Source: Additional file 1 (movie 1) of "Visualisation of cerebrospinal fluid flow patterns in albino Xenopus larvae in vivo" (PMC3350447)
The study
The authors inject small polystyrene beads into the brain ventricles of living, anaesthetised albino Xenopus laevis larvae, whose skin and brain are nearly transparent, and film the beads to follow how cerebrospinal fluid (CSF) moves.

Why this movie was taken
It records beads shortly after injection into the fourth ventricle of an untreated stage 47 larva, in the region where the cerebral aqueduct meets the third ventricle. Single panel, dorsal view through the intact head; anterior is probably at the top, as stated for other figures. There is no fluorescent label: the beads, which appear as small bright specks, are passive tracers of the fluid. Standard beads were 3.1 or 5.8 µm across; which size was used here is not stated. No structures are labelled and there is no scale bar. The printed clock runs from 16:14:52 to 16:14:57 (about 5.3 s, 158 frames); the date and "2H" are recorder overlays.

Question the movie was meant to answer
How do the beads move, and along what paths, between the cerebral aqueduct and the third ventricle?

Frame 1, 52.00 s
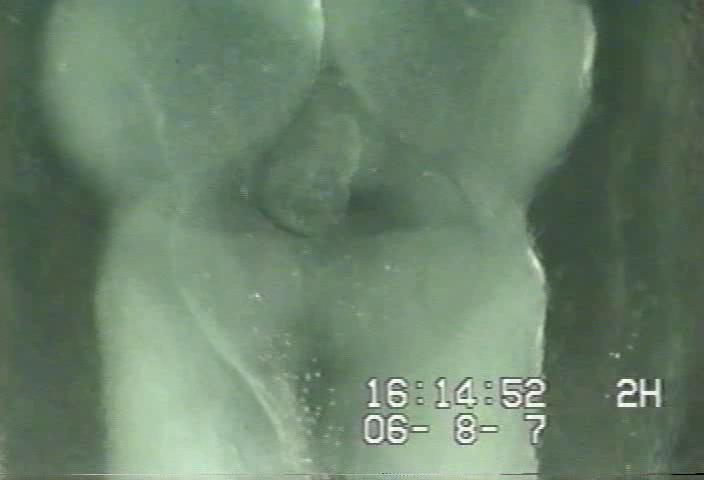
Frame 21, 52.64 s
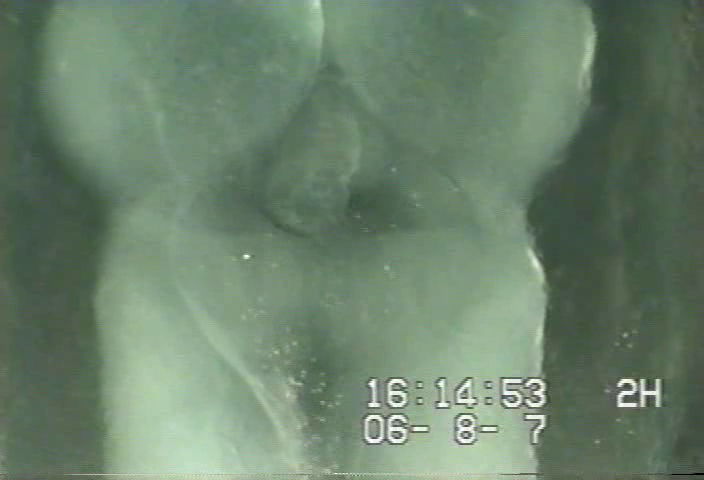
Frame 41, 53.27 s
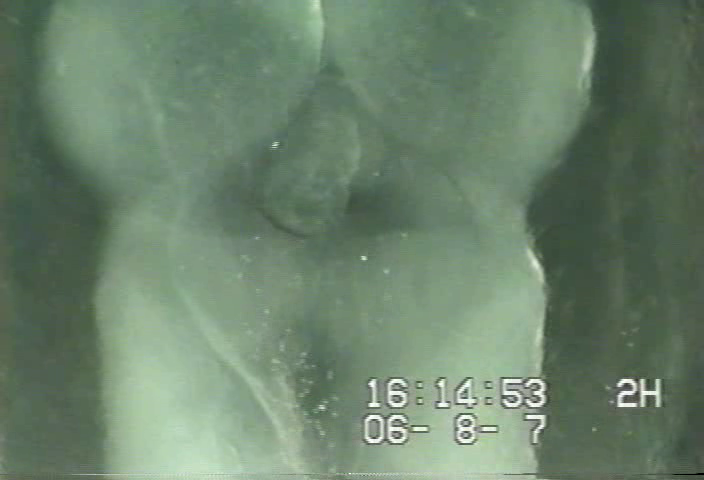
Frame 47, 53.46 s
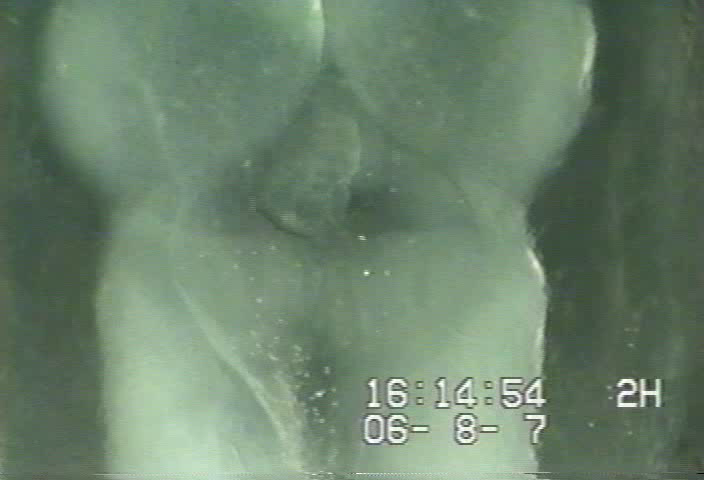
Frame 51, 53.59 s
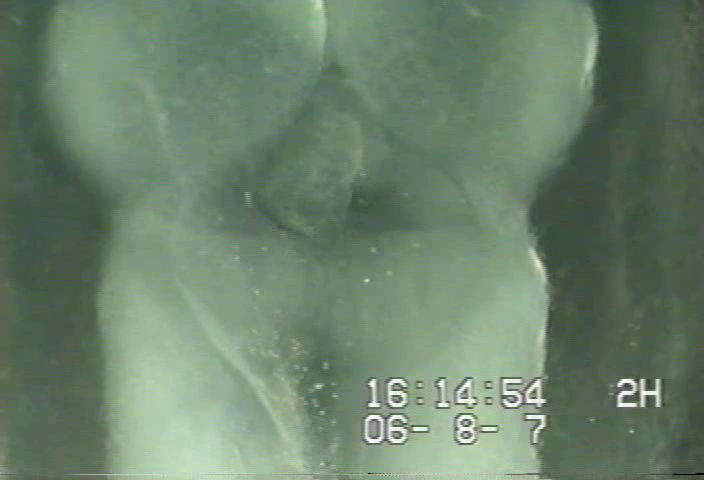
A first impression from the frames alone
The third-ventricle gyre keeps one left-right sense throughout the movie. Frames: beads run forward on one side, cross behind the oval body and run backward on the other side. The two lanes never swap sides over about 5 s. Bead speeds in the two lanes are often similar, while the brain outline is nearly still. The summary notes the same on-screen sense in two other movies of this study. A paired, roughly symmetric ventricle would not by itself choose a direction. Inference: ciliary beat direction, cilia distribution or ventricle shape is biased left-right at this junction. Alternatives are residual injection momentum, head tilt, or a focal plane that cuts two stacked layers obliquely. The bright ridge seen only on the inflow side shows that illumination or tilt is not symmetric here.

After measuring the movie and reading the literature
One-way clockwise brain-fluid loop, already tabulated by authors
In one filmed tadpole the brain fluid runs forward on the left of the third ventricle and back on the right for all 5 seconds, a handed loop the authors already reported and found clockwise in 198 of 479 larvae, the opposite way in 62 and symmetric in 105.

What is untested comes first. No movie here blocks cilia, rotates the head or varies injection side, so why the loop takes one direction is not shown. The loop itself is shown, and the source paper already reports it.

In movie 1, one larva, 41 of 44 directed tracks in the left lane run forward and 28 of 29 in the right lane run backward, in all six time windows. Behind the choroid plexus 35 of 37 tracks cross left to right. Motion is 94-97% clockwise for any of five centres; shuffling the frames leaves at most 2 tracks in either lane, and reversing them flips the directions. The lanes are similar in speed (62 and 68 px/s), the crossing faster (99 px/s). The head barely moves.

Two of two other third-ventricle clips agree, though they look alike and may be one animal. The right lane is backward in all 1203 vectors of S2 and all 632 of S4; the centre-left stream is 84-86% forward. Some measurements weaken the simple picture. S4's whole field is only 60-78% clockwise, its left wall runs backward in 55 of 60 vectors, and S2's left wall is mixed. So "in on one side, out on the other" leaves out wall outflow, which Fig 3c also draws. In S5 the lateral ventricles come out mirror-symmetric, so the method does not force a handed answer.

Injection momentum is unlikely. Track speeds show no decay, although mean aqueduct velocity falls 11% by segment; viscosity would stop coasting in a fraction of a second (established physics), and the authors saw the same flow after re-injection at 30 minutes, n=5. Figure 1 shows the fourth-ventricle needle near the midline. Operator side bias and depth effects are not closed.

Figure 3a is this movie with the same arrows. Table 1: entry left 190, right 95, no difference 160 of 467. Table 2: clockwise 198, counter-clockwise 62, symmetric 105 of 479. Distinct left-right differences are absent at stage 46. So the sense is biased, not fixed: 76% of handed larvae but only 41% of all are clockwise.

Ciliary layout plus cavity or plexus shape is the likely cause (inference, about 0.65). The nearest later work opened, PMC6470164, ties Xenopus flow fields to cilia genes but in side view. Whether the bias follows body laterality is open. The observation is real and not new.

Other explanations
(1) Residual injection momentum, about 0.02. Against: no decay by track (aqueduct slope +1.33 px/s per s, 95% interval -0.63 to 3.15); inertia in a cavity this small dies within about 0.1 s (established physics); Table 2 was scored minutes later and re-injection at 30 min gave the same pattern, n=5. For: mean forward velocity of aqueduct segments falls from 52.4 to 46.6 px/s, 11%, over 5 s, and the lane slopes are too loose to exclude modest change. (2) Injection site or side, about 0.05. Fig 1d shows the fourth-ventricle needle near the midline, and Fig 1b a lateral injection on the image right; lateral injection gave similar flow, n=9 and n=3. Results are not split by side, so a constant operator bias stays open. (3) Tilt or oblique focal plane as sole cause, about 0.1. For: the aqueduct has opposed dorsal and ventral streams, and S4 has backward flow on both walls (left wall 55 of 60 vectors backward). Against: near-symmetric outline and brightness and the sideways crossing. No depth data, so it cannot be closed. (4) Cavity shape or stage: distinct left-right differences absent at stage 46, n=21; authors suggest the narrow cavity. Compatible with the best explanation. (5) Off-centre choroid plexus steering the fast crossing: plexus looks slightly left by eye; untested.

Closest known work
PMC3350447 (source, opened): the same movie and the same observation, scored in 467 and 479 larvae; nothing in the observation is left as new. PMC6470164 (passages opened): five Xenopus CSF flow fields with fixed rotation sense, most lost in cilia-gene morphants; but mid-sagittal, so not left-right. PMC7731788 (passages opened): same five fields with speeds. PMC3848805 (passages opened): foxj1 and ciliated third-ventricle choroid plexus; no left-right third-ventricle flow in the passages returned. PMC7017332 (one passage opened): mouse third-ventricle streams and whirls set by oriented cilia. PMC9495466 and PMC4915066: seen in search only, not opened. Left over: only the lane speeds and the frame-by-frame constancy over 5 s, which are measurements of a known result.

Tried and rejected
Bright-bead tracking failed on S2, S4 and S5 (dark beads); redone on inverted contrast, 0-2% ambiguous links. Whole-field clockwise scores are weaker in the repeats than in movie 1: S2 77-84% and S4 only 60-78% depending on centre, and S4's left half alone 44%. The S4 field crops the front of the loop and includes wall outflow and the incoming stream, so the claim there rests on local boxes. S2's left wall is mixed, 46% backward of 175. S5 left half 86% and right half 1% clockwise, so the score detects mirror symmetry. A larger frame difference about every 12 frames is probably cadence or compression, cause not checked. Top-row head-edge detection picked a wrong edge and was ignored. The 258 tracks of a check include some on the head rim and printed clock; these lie outside the lane boxes.

